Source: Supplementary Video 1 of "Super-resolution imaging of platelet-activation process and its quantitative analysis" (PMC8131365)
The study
The authors use super-resolution fluorescence microscopy, live imaging and electron microscopy to follow how the cytoskeleton and organelles of human platelets are arranged before and during activation, which in most of the experiments is induced with the drug PMA.

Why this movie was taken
It is part of the opening live-cell description of platelets in early contact with glass. Platelet-rich plasma from healthy adult donors was diluted in buffered saline, placed in a glass imaging dish and covered with a second coverslip. The text implies that no agonist was added here. Imaging is by 3D optical diffraction tomography (holotomography), without any stain: grey level reflects refractive index, brighter meaning higher. Single panel, no printed clock. The matching figure shows snapshots 5 min apart; the interval between the movie's frames is not stated. Scale bar 1 µm.

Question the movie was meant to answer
How do living platelets behave over time in early contact with a glass surface, and does their shape or outline change?

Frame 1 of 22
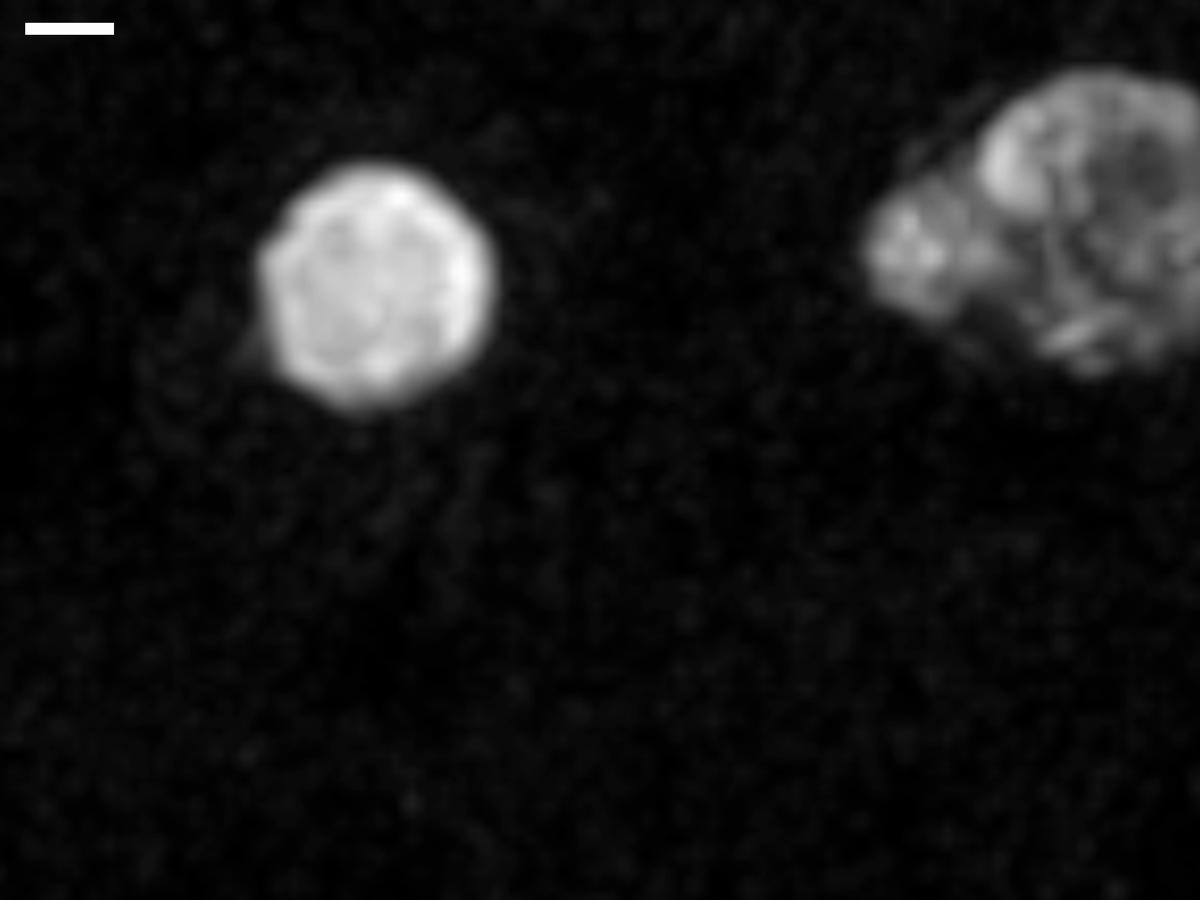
A platelet is an anucleate fragment of a megakaryocyte, built to stay inert in flowing blood and to stick quickly to a wound. From other work, a ring of microtubules under the membrane and a spectrin-actin skeleton hold the resting disc, while the cytoplasm carries alpha granules, dense granules, mitochondria and the open canalicular system, a membrane reserve. On a surface, integrins, often engaging adsorbed plasma fibrinogen, signal for actin assembly, and filopodia and lamellipodia can follow. With no agonist apparently added, this experiment asks whether glass contact alone sets off that change.

The isolated platelet still looks compact and largely unspread: it is about 2.7 µm across, nearly round, and uniformly high in refractive index, which reports dense, protein-rich content. Its denser margin would fit a peripheral cytoskeletal band, but refractive index cannot identify microtubules. Slight corners and one faint wisp at its edge may be early protrusions, though the wisp is close to background.

Its neighbour, partly out of view, is already different: larger, lobed and uneven, with dense patches around low-index regions. It may be a more activated, spreading platelet, or several platelets stuck together; one frame cannot decide.

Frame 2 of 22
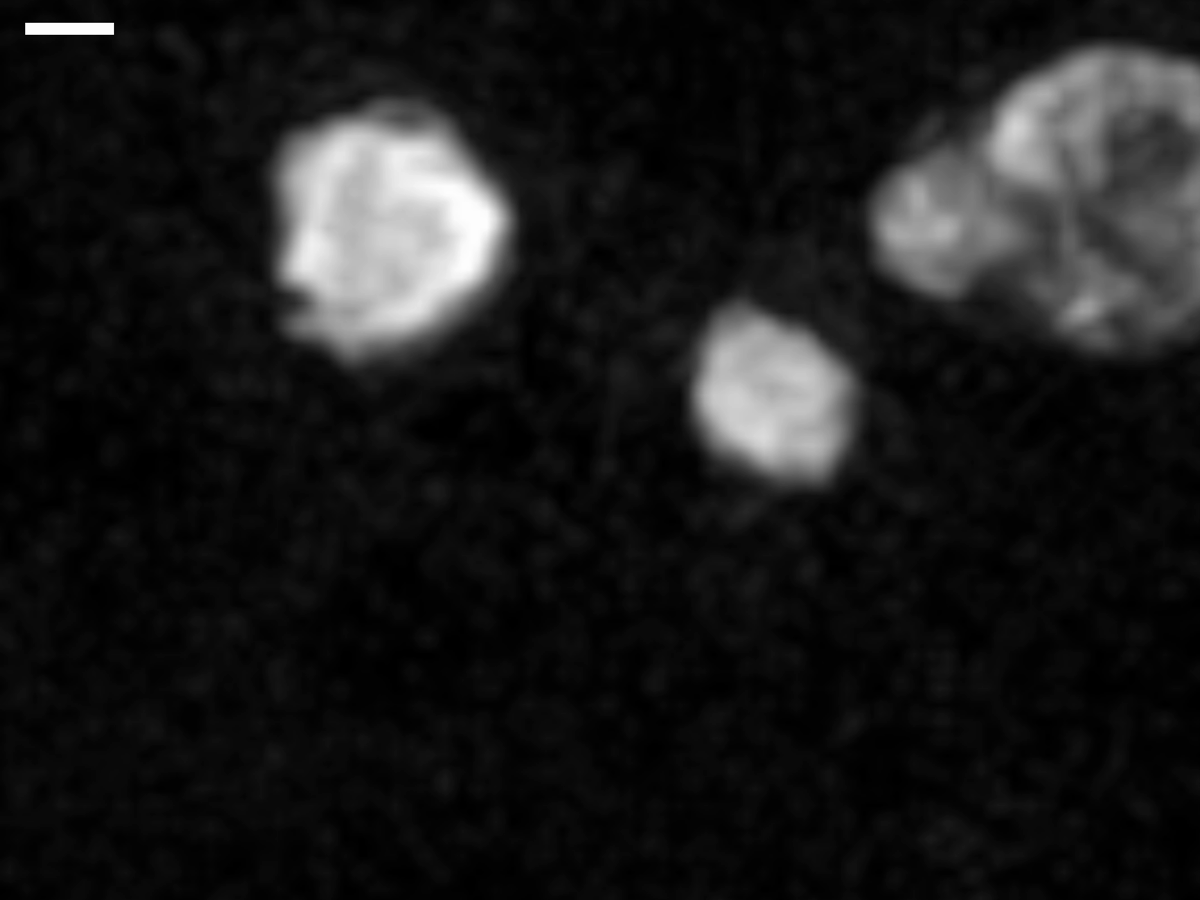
The isolated platelet is losing its smooth resting outline, the first sign here that it is responding, probably to the glass. It now has a pointed corner, straight or hollowed sides, a notch beside a small projection, and a thin, low-index loop of membrane on the side away from the notch. It is still only about 2.7 µm wide, so it is reshaping its edge rather than spreading. Local actin assembly pushing against a remodelling cortex is the likely cause. The loop could be an early ruffle or a small bleb, and a tilted disc cut at another level could also account for some of the angularity. The denser margin has thickened on one side, suggesting redistributed content.

This platelet also moved further than its lobed neighbour, so it is probably not yet firmly anchored. A smaller, slightly angular platelet, about 2 µm across, has appeared between them, probably settling from the plasma. The neighbour keeps its lobes and low-index pockets, so its architecture is stable over this interval.

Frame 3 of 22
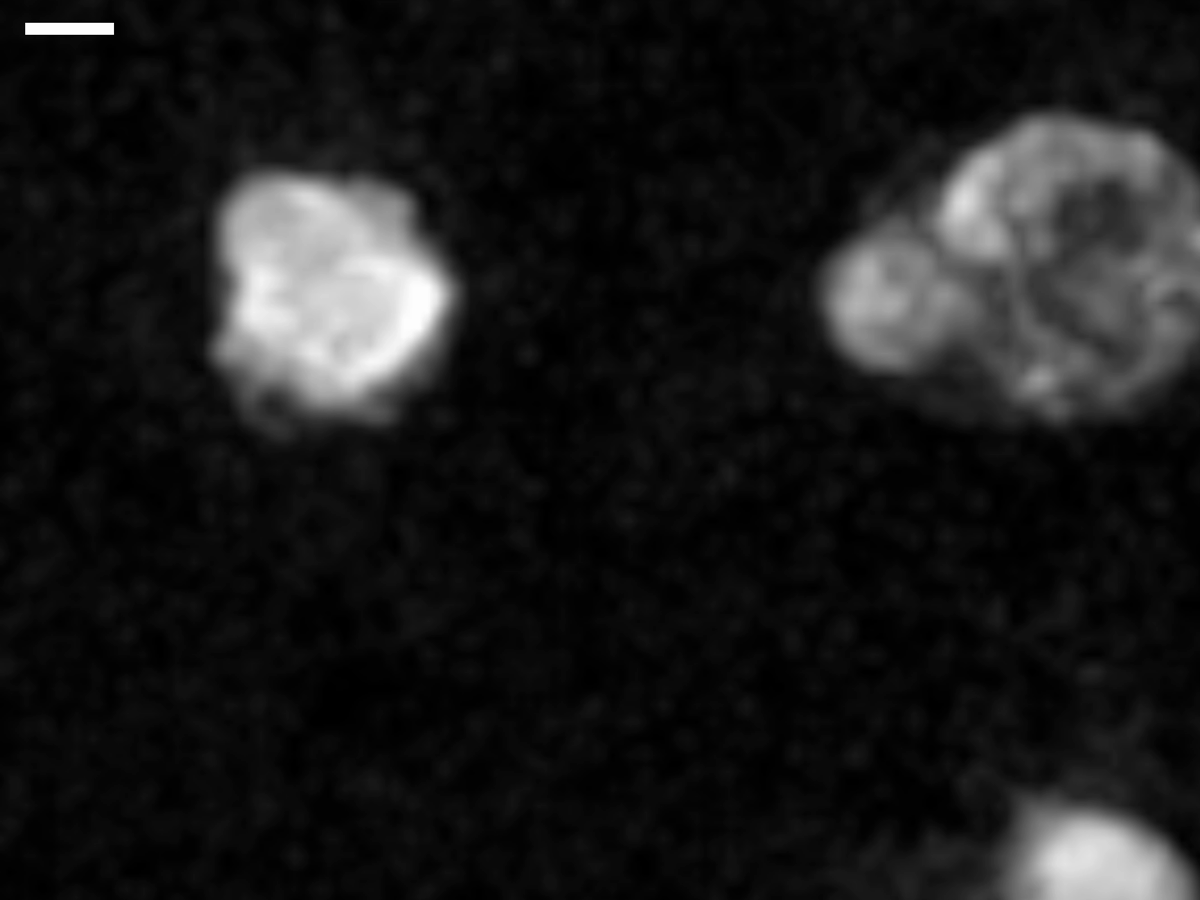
The isolated platelet is now reshaping around much of its edge, pushing out thin membrane while its body stays compact at about 2.7-2.9 µm. The earlier loop has given way to a squared, low-index flap, the notched side carries a ragged fringe with a small curl, and a rounded lobe bulges beside the flap. Low index suits thin, organelle-poor folds, probably actin-driven ruffles; the smooth lobe could instead be a bleb where the membrane-cortex link has weakened. The dense pointed side keeps its place, so simple rotation in the plane is unlikely, though tilt remains possible.

The isolated platelet and its lobed neighbour shifted almost equally, so this motion is mostly shared drift, weakening my earlier inference of poor anchorage. The small platelet did not keep pace and has left its place, so it was not firmly attached; the cell at the field's edge may or may not be it. The neighbour's side lobe is rounder and better defined, favouring a joined small platelet or a bleb.

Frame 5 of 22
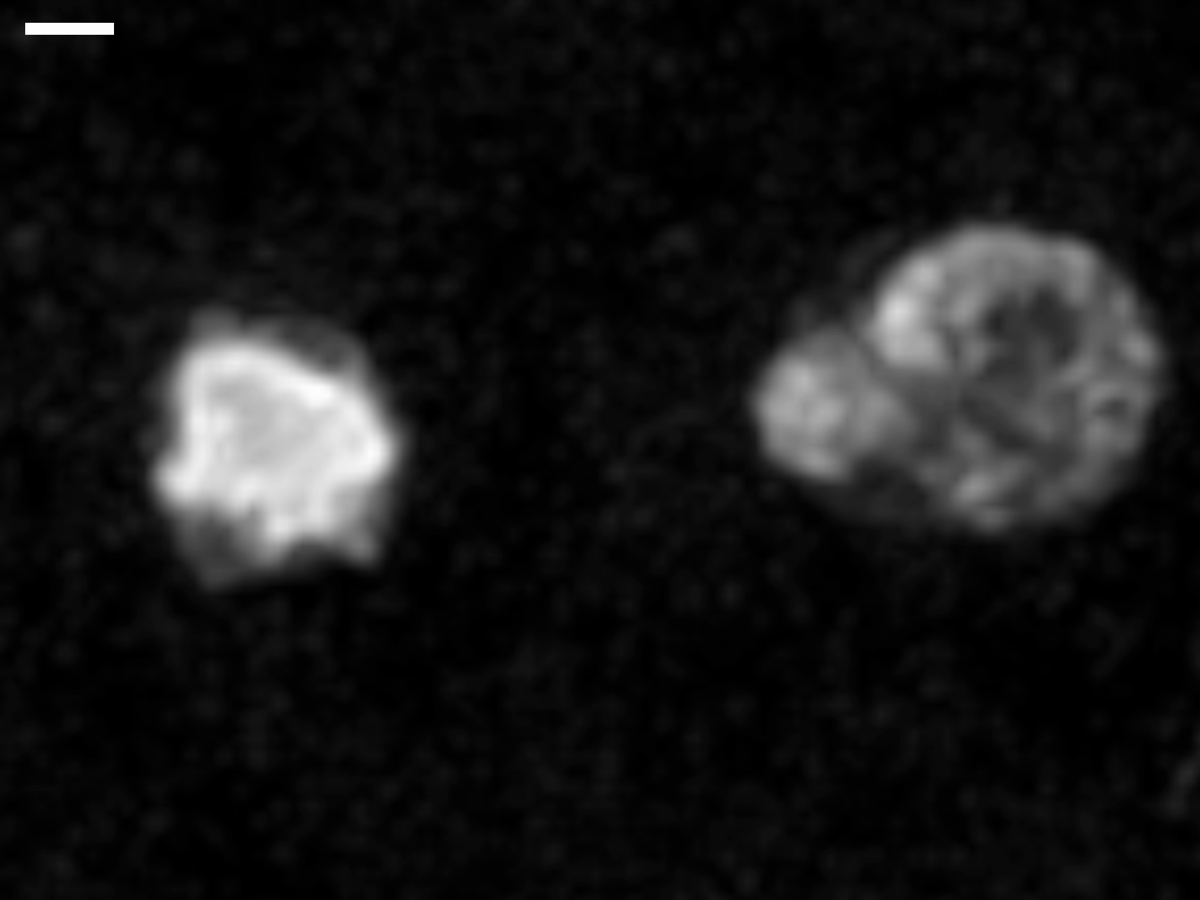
The isolated platelet is separating into a dense, angular body and thin, organelle-poor membrane, still without clear net spreading: it remains about 2.8 µm wide. The rounded lobe is gone, as expected of a short-lived bleb or fold, though tilt could hide it. The ragged fringe has filled out into a low-index veil spanning a hollow side, a thin loop arches over another side, and a new point projects beside the veil. Points with membrane between them suggest actin-driven filopodia and small lamellipodia, but filaments are not resolved. The dense material lies around the body's rim, so organelles have not visibly gathered centrally, as they do in fully activated platelets.

Its neighbour, now wholly in view, keeps a granular, roughly 3.4 µm body with low-index pockets. Its persistent, dense side lobe looks more like an attached small platelet than a bleb. The pair drifted largely together, with about 0.5 µm of relative movement. The third cell left independently, so it was not anchored.

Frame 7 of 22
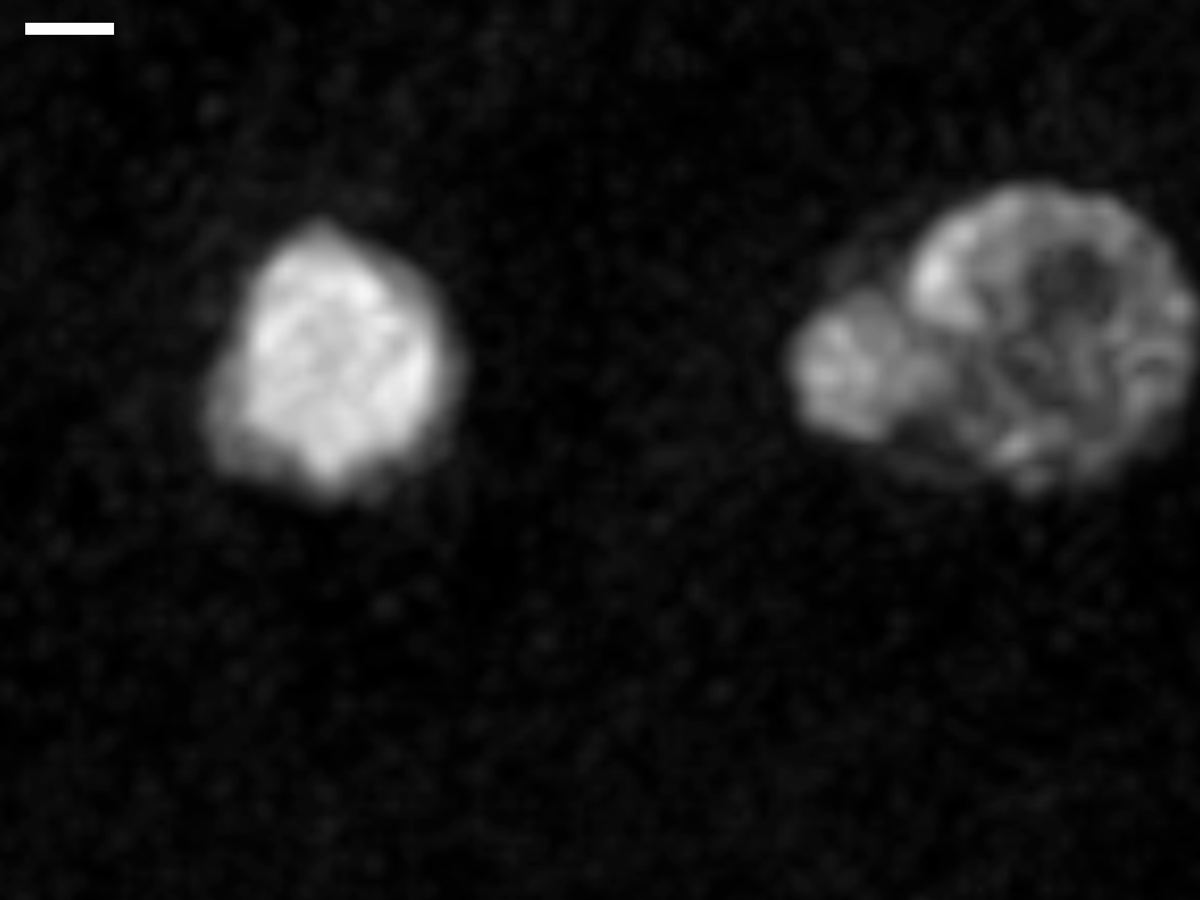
The isolated platelet keeps remodelling its edge, turning over thin membrane rather than building one lasting lamella. Its ragged veil and small folds first filled in, leaving a curled fold on the side facing its neighbour, then gave way to a smoother low-index skirt. The arched loop around a low-index pocket also lost its clear outline, while the dense body became oval with two blunt points. Cycles of actin assembly and retraction probably drive this, though a tilting cell cut at a new level would look similar. The whole outline is still only about 3.0 by 3.2 µm, so there is no clear net spreading.

The dense rim has become patchier, so my earlier reading of it as a stable peripheral band looks weaker; organelles have not obviously gathered centrally.

The neighbour keeps its lobe, granular body and low-index pocket, which argues against a field-wide focus change. The isolated platelet again shifted about 0.5 µm relative to it, so at least one of them is not firmly anchored.

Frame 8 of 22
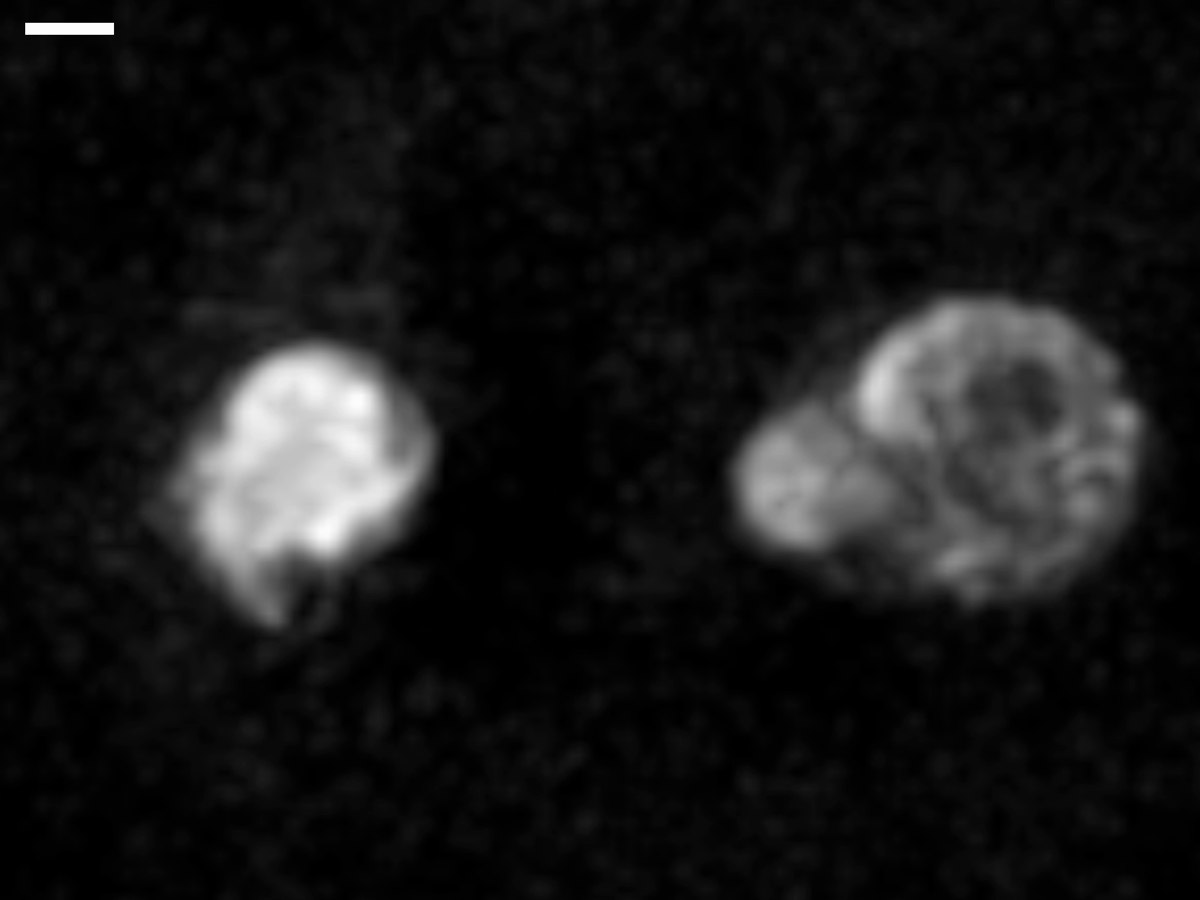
The isolated platelet has remodelled its edge again, now drawing some of its cytoplasm into a tapered projection. The upper point has rounded off and the blunt lower one is gone. Beside its former place, the body extends about 0.7 µm, next to a low-index notch partly bridged by a faint strand. The projection is broad-based and denser than the earlier skirt, so it looks more like a pseudopod or curled fold than a bare filopodium. Actin pushing at the tip while the adjacent edge retracts is a likely cause, but a fold cut at a new level could look the same.

A thin rim again encloses a low-index crescent facing the neighbour, so the earlier loop may have been hidden rather than lost. Dense patches remain mostly peripheral, without clear central gathering. At about 3.2 by 3.3 µm, the platelet shows no convincing net spreading.

The neighbour and its lobe are nearly unchanged. The cells drifted over 1 µm largely together, so this motion says little about adhesion.

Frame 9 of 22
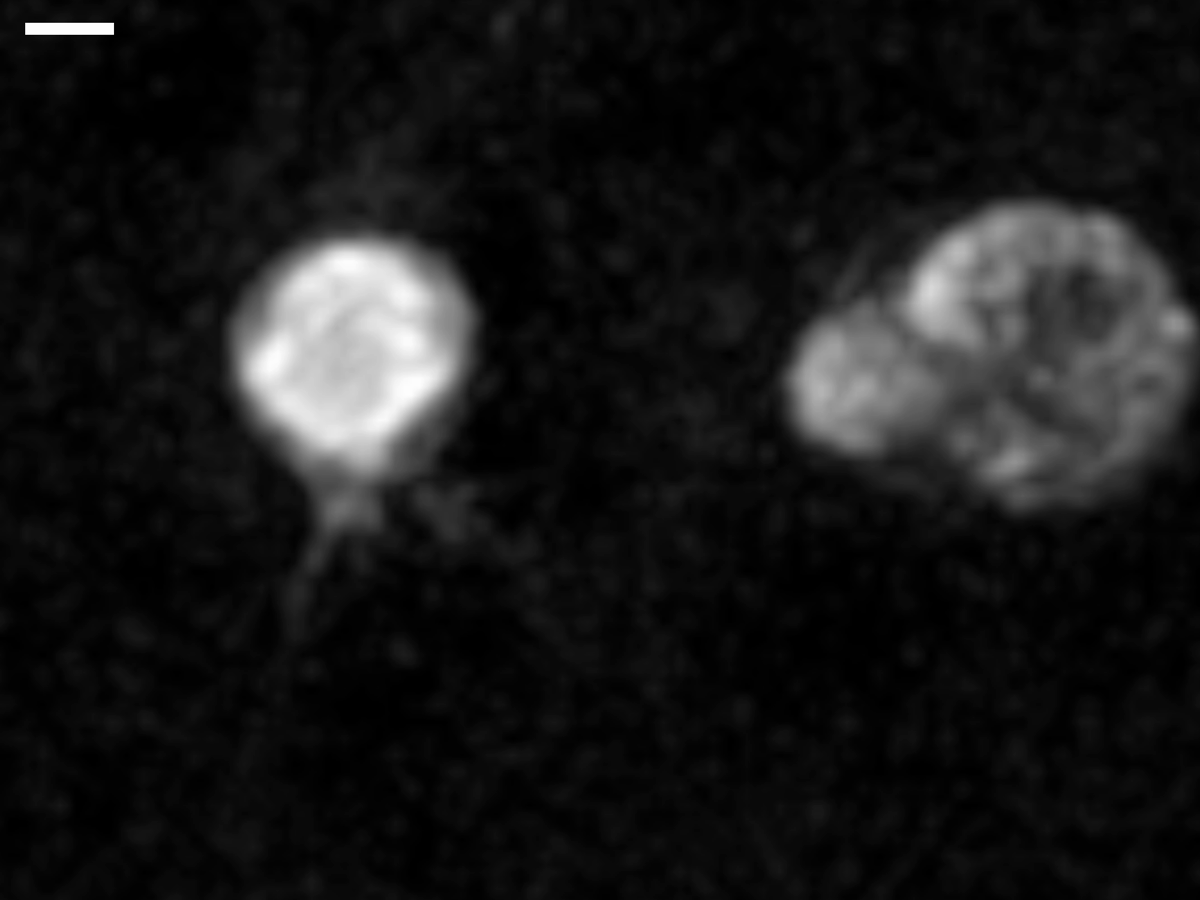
The isolated platelet has rounded up and now carries a filopodium-like process, the clearest protrusion so far. Its notch and blunt pseudopod are gone, leaving a nearly circular body about 2.8 µm across. From a low-index, triangular base, a process roughly 0.3 µm wide runs almost 2 µm before fading out. A bundle of actin filaments pushing from the tip is the likely cause, while cortical tension rounds the body. A membrane tether or retraction fibre would look similar, but nothing shows the body being pulled away from a stuck tip: the neighbour makes the same jump to within about 0.2 µm, and so does a platelet in the study's companion live movie, so the field probably shifted with the stage. A fainter patch beside the base stretches outward toward the neighbour's side and may be another fold or a second process leaving the imaged plane.

The dense patches again form a ring around a paler centre, partly reviving the peripheral-band reading, and organelles have not gathered centrally. The thin membrane still hugs the body, so this is extension without spreading.

The neighbour keeps its lobe and granular body, though its low-index pocket is less distinct.

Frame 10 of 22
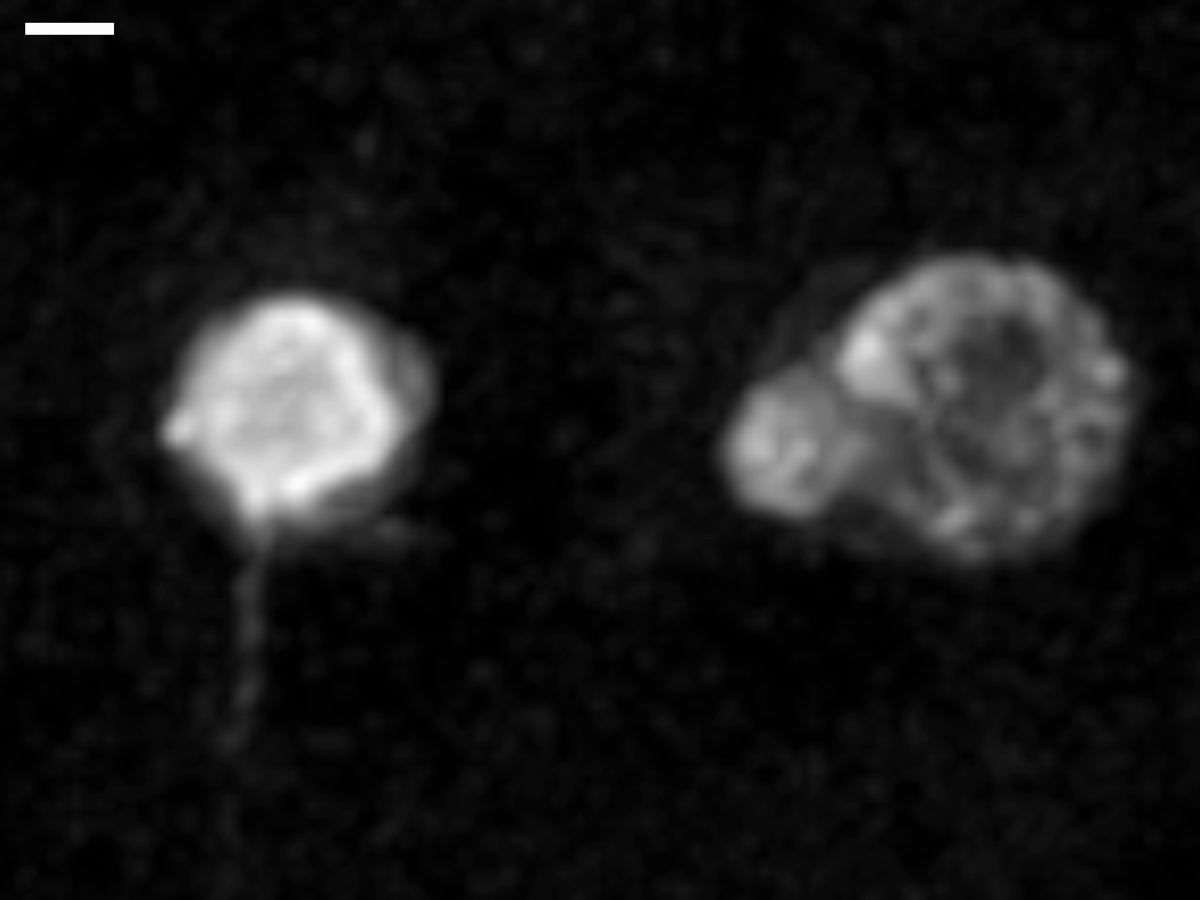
The isolated platelet has kept its filopodium-like process and probably lengthened it, so this is a persistent structure rather than a passing fold. The process is now straighter and traceable for about 2.6 µm, up from nearly 2 µm. The low-index triangle at its root has given way to a short, dense taper of the body, perhaps as cytoplasm moved in and the base membrane narrowed. Tip growth by bundled actin fits, though more of an existing process could simply have entered the imaged plane. Beside the root, where the faint patch lay, a second short, low-index projection now points toward the neighbour's side. It could be a fold lying along the edge or the base of a second process.

The platelet also bears a small, dense bead on its far edge, possibly a bud or protrusion seen end-on, and a thin fold facing the neighbour. Its dense rim still surrounds a paler centre, and its body remains compact, so protrusion continues without clear spreading.

The neighbour keeps its lobe, and its low-index pocket is distinct again, so that pocket persists. The two cells keep their spacing to within about 0.1 µm as the field shifts.

